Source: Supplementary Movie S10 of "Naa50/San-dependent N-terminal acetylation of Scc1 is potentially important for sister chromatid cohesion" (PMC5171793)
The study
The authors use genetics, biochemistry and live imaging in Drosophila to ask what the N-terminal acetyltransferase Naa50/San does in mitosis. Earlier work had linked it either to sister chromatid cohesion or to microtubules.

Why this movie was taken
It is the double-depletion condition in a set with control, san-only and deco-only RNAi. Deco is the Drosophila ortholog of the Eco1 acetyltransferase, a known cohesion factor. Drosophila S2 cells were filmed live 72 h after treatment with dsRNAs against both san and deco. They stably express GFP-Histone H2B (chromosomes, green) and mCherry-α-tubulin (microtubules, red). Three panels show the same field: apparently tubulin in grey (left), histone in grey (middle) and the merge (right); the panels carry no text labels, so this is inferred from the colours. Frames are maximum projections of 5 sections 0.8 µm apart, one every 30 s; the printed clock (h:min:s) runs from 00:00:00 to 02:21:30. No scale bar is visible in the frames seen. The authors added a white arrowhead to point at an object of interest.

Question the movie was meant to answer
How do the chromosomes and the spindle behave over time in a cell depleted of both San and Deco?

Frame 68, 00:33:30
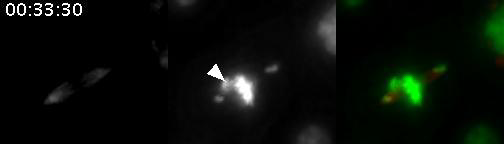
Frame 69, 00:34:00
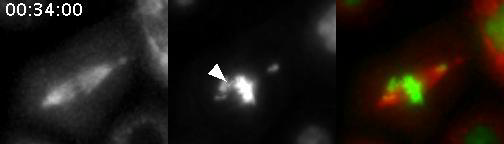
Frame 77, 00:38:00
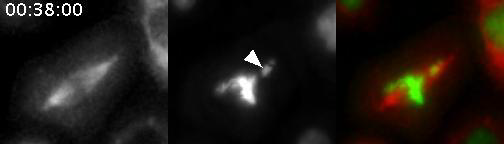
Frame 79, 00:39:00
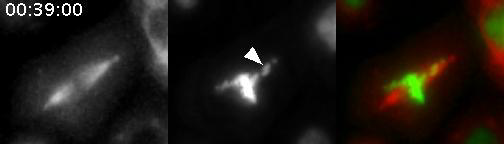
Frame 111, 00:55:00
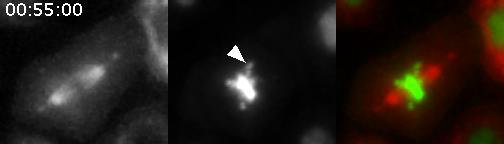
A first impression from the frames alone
A two-lobed piece parts into about equal halves that follow different paths. The earlier notes measured nearly equal H2B in the two products around 00:40. One returns to the plate by about 00:41:30 and the other stays poleward until about 00:46. This is the best candidate in the movie for a direct view of sisters parting without anaphase. It is uncertain because two pieces had met there minutes earlier.

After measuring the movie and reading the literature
The 'splitting' chromosome was two passing pieces
In one dividing fly cell, a chromosome piece that seems to split into equal halves is best explained as two separate pieces that had met about two minutes earlier and parted again, not as sister chromatids seen coming apart.

Limits first. This is one event in one cell. The tests that would identify sisters, a centromere count or a locus tag in each piece, cannot be run: the movie carries only H2B and tubulin in a maximum projection.

The question was whether a chromosome piece in a cell lacking San and Deco comes apart into sister chromatids without anaphase. A two-lobed body is visible at 00:39:30 and two pieces at 00:40:30. The arrowheaded piece, A, is back at the plate by about 00:42; the other, R, stays in the half-spindle until about 00:46-00:47. Their H2B is roughly equal, A/R 1.02-1.48 over all settings. That part of the observation stands.

Its history overturns the reading. A faint dot, C, sits near the pole from 00:28. A brighter piece, B, leaves the plate and joins C at 00:32. The arrowheaded piece, E, leaves the plate at 00:36:30 and runs into B+C by 00:37:30.

H2B bookkeeping favours a meeting. The poleward body held 7241 units before E arrived; afterwards R plus C hold 7306. A second background method gives 6162 and 5840. Had E split into A and R, C would need to carry all of P, yet is 2.5-3.1 times too small, and E would need about 10,200 but holds 6307; both fail in six of six settings. A merger that can be seen, B with C, is recovered with 15% excess. Some numbers are less tidy: C reads 29-43% higher after the merger than before, E is measurable in one frame beside the plate, and neighbouring brightness varies by about 20%. These are smaller than the gap that rejects a split, but leave room for haze or small exchanges.

So, seen: three pieces, two meetings, one parting. Inferred: that A is E and R is B. Untested: contact against overlap, and cause of movement. That B and E are sisters which parted earlier in the plate is not excluded (about 8%).

Free pieces moving to and from poles are reported by the source paper, and isolated chromatids do so in fly embryos after cohesin cleavage (PMC6168270). Fig. 3D skips this episode.

One of four other movies holds a better lead. In S3 (san RNAi) a polar body of about 24,400 units, tracked through 199 of 199 frames, parts into 11,707 and 11,721 at 02:29 beside an intact plate. It also segments unequally in six frames, so sister identity there is inferred too. Uncoordinated cohesion loss is known in human cells (PMC3149067).

Verdict: real parting, wrong interpretation, low interest.

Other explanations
1) E was a sister pair that came off the plate and split into A and R, P remaining as C (about 3%). Predicts C = P and E = A+R. Both fail in all six settings. 2) B and E are sisters that had parted earlier inside the plate, met again and re-parted (about 8%, a subset of the best explanation). Similar H2B allows it; chromosomes of like size predict it too; their origin is hidden in the plate, so it is untestable here. 3) P was a cohesive pair B+C separated by E: B and C were seen apart at frames 57-64 and differ two-fold, so not equal sisters. 4) Arm folding or a focus change within one chromosome (about 3%): does not give separate tracks before the meeting. 5) Exchange of material between pieces during contact: not excluded; the C increase would fit it, as would haze.

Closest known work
PMC5171793 (source, passages opened): same cell; reports oscillating single chromatids; does not describe this meeting and parting. PMC6168270 (passages opened): nearest independent paper; in fly embryos after cohesin removal, isolated chromatids cycle through attachment and detachment. Same behaviour; differs in system and in acute cleavage. PMC3149067 (passages opened): human cells in long metaphase arrest lose cohesion on some chromosomes only; same kind as asynchronous sister separation, differs in cause. PMC4527282 (abstract opening only): live imaging in esco2 mutant zebrafish. Left as new: nothing beyond the description of one chance meeting.

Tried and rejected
Sister splitting of E: budget fails in six of six settings. Equal intensity as proof of sisterhood: any two similar chromatids give it. Background choice: second method agrees. Repeated frames, panel shift, flicker. CID counting: S10 has none and S6 is another cell. Frame 75 P2 (4250) not used: its mask is cut by touching E. A first forward track of the S3 body locked onto a neighbour after frame 210 and lost it from 227; replaced by a backward track from the parting.

